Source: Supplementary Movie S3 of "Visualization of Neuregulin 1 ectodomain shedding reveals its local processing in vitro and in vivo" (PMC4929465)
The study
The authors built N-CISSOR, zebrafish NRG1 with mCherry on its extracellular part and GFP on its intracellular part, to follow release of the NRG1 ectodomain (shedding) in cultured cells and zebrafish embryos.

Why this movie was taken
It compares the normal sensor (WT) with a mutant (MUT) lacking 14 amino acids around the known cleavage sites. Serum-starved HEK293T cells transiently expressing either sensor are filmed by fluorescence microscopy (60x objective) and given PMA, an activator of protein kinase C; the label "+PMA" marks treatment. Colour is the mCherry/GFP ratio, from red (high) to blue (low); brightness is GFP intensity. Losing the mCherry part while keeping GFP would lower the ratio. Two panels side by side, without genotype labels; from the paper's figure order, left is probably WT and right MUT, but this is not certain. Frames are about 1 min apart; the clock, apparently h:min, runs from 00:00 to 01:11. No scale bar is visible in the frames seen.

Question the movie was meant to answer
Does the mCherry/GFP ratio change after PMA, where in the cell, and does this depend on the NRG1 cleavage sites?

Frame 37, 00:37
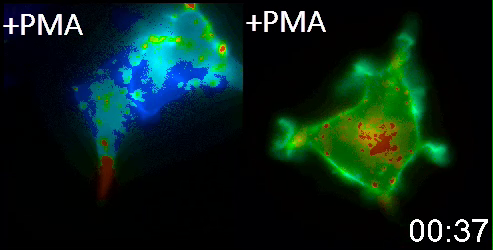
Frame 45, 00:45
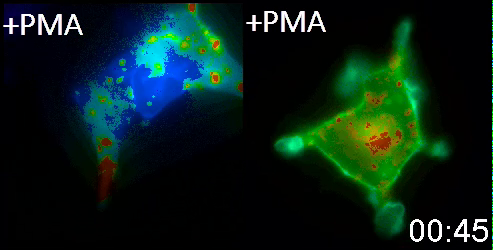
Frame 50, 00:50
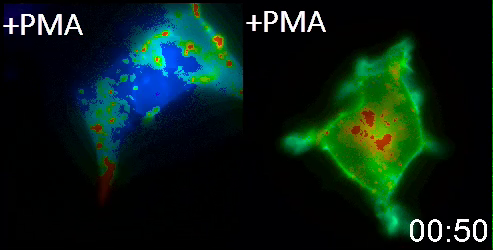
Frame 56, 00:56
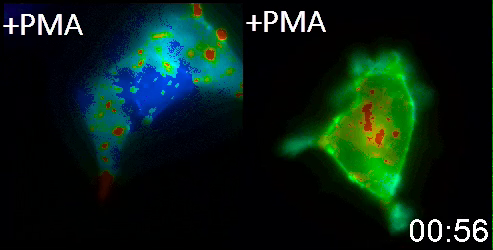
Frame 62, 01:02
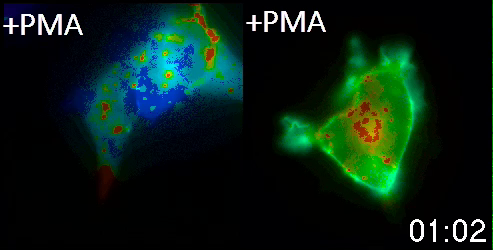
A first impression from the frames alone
Uncleavable sensor builds up a central, GFP-bright, mCherry-rich halo beginning about 20 min after PMA, possibly a PKC-driven juxtanuclear recycling compartment. Seen: before and soon after PMA, the high-ratio bodies are scattered and the interior between them is dim and rather uniform. From about 00:31-00:37 a diffuse zone, brighter in GFP and higher in ratio, forms around the central bodies, and the periphery looks more uniformly lower. The halo persists to 01:11 although the bodies in it split, form a broken ring around a bright centre (about 01:02) and regroup. My notes treated this as endolysosome clustering. A halo that is also bright in GFP does not look like acid-quenched lysosomes alone. Established: sustained PMA in HEK293 cells can gather PKC and recycling endosome membrane into a juxtanuclear compartment called the pericentrion, over tens of minutes. Inference: sensor that cannot be cut may be internalised and held there, so PMA could remove NRG1 from the surface by two routes, cleavage and sequestration. A thicker or rounder cell centre could also brighten it.

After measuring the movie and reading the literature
Bright sensor patch sharpens modestly after PMA
In the one filmed cell carrying the uncuttable sensor, a bright central patch that was already there before the drug stood out modestly more from about 15 minutes after PMA, while mCherry-rich bodies became confined to the centre; whether PMA caused this, and which organelles are involved, is untested.

This is one cell (1 of 1 mutant filmed), with no vehicle control and no organelle marker, so the cause and the compartment are untested. The nearest comparison, one GM6001+PMA cell whose sensor also stays uncut, shows no such patch.

PMA activates protein kinase C and makes cells shed the NRG1 ectodomain. The right-hand cell carries a sensor lacking the cleavage region; Fig. 3e confirms it is the mutant. The first reader saw a halo, bright in GFP and rich in mCherry, form in its centre and suggested a PKC-driven recycling compartment.

The halo exists but is not new after PMA: a weaker patch sits among the red bodies in frames 3-9. Its GFP relative to the surrounding ring was 1.35 before PMA, dipped to 1.25 during ruffling, had recovered by frames 22-26, then rose from frame 27, about 15 min after PMA, to 1.50 in frames 41-50. Leaving out red bodies gives the same course. The gain is modest, and the last frame, 1.37, is no higher than frames 5-6. The patch's absolute GFP rose about 24%, while summed GFP of the cell body rose 29%.

Red bodies became confined to the centre: their central share went from 0.67 before to 0.90-0.97. The central red area itself did not clearly grow, so bodies may have moved inward or outer ones may have dropped below the red threshold.

Mostly likely, a juxtanuclear pool of neutral sensor, perhaps Golgi or recycling membrane, became clearer after ruffling, with acidic bodies around it (45%). The authors showed that mCherry-only dots are acidic: bafilomycin restores GFP, with Rab7. The patch's excess ratio (0.61-0.74 later) exceeds the whole-cell value (0.44-0.47), against added surface membrane alone, though blur from red bodies may contribute. Shape change with a general GFP rise is the main rival (25%): the GM6001+PMA cell brightened centrally from 115 to 168 with flat ratio, as its width and total GFP rose.

The pericentrion remains possible (20%). In PMA-treated HEK293, EGFR moves to a juxtanuclear Rab11 compartment, and LAMP1 clusters in the same area. But here the patch predates PMA and peripheral GFP does not fall. Sequestration as a second route for removing NRG1 gets 12%.

Fig. 3e shows the central red bodies at 30 min without comment; Fig. 3d averages whole cells. Rab11 and LAMP1 markers, surface labelling, a volume dye and a MUT+DMSO control would decide it.

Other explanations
1. Cell shape (thickening, retraction) together with an overall rise in GFP, about 25%.
For: whole-body GFP rose 29%. In the GM6001+PMA cell central GFP rose 115 -> 168 with flat ratio, correlating with half-width (r = 0.81), although its total GFP also rose about 29%, so thickness itself was not measured. WT+PMA brightens centrally too. Phorbol ester shrinks HeLa cells expressing PKC-gamma at 30-60 min.
Against: it does not explain the patch's higher ratio or the loss of peripheral red; patch contrast hardly follows cell area (r = -0.18).

2. PKC-driven juxtanuclear recycling compartment (pericentrion) holding uncut sensor, about 20%.
For: timing, HEK293 cells, and neutral GFP with mCherry. PMC3823608 shows PMA-driven juxtanuclear EGFR with LAMP1 clustering in the same area.
Against: the patch predates PMA; peripheral and total GFP rise rather than fall; the GM6001+PMA cell, also uncut, has no such patch; no marker.

3. Focus or display effects, about 10%.
For: abrupt change on drug addition (frame difference 4.2 -> 7.8); edge sharpness rises from 20-22 to 26-27 late, so focus may have changed; 8-step display with a red threshold.
Against: contrast rises gradually over about 20 frames and the body is not saturated.

New sensor arriving through the Golgi is not separable from the best explanation.

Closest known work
Nearest: PMC3823608 (opened). In serum-starved HEK293, PMA for 60 min moves EGFR to a juxtanuclear Rab11 compartment, needing PKC and PLD; LAMP1 clusters in the same area without overlap. Same: cell line family, drug, timing, central position. Different: EGFR, confocal, markers and inhibitors. Left as new: only that one cell with uncut NRG1 sensor shows a compatible pattern.

- PMC3978357 (opened by passages): phorbol ester in HeLa puts PKC-gamma around the centrosome, with cell shrinkage at 30-60 min and macropinocytosis. Supports rivals 1 and 2; cargo differs.
- PMC5059621 (opened by passages): PMA raises surface ADAM17 in HEK293, then internalisation and degradation. The protease, not an uncut substrate.
- PMC5604983 (abstract only): classical PKC activation gives perinuclear PKC/PLD2 in recycling endosomes.
- PMC4929465 (source, opened): acidic sensor bodies; no PMA effect on their position in the text read.
No paper on central gathering of uncut NRG1 after PMA appeared in the searches.

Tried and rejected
- Unconstrained peak tracking jumped to ruffles and the bright lower corner in frames 12-20 and 52-59; replaced by a confined search.
- The first hue table had a spurious step; corrected from the colour bar.
- Distance-from-edge centre/periphery measures diluted the patch and showed no lasting rise.
- Patch tracking in the Movie S1 cells mostly landed on edges or ruffles; only the broad measure and direct views are used there.
- Rejected: uniform interior before PMA; onset only at frame 31; reading the higher central share of red as proof of inward movement.

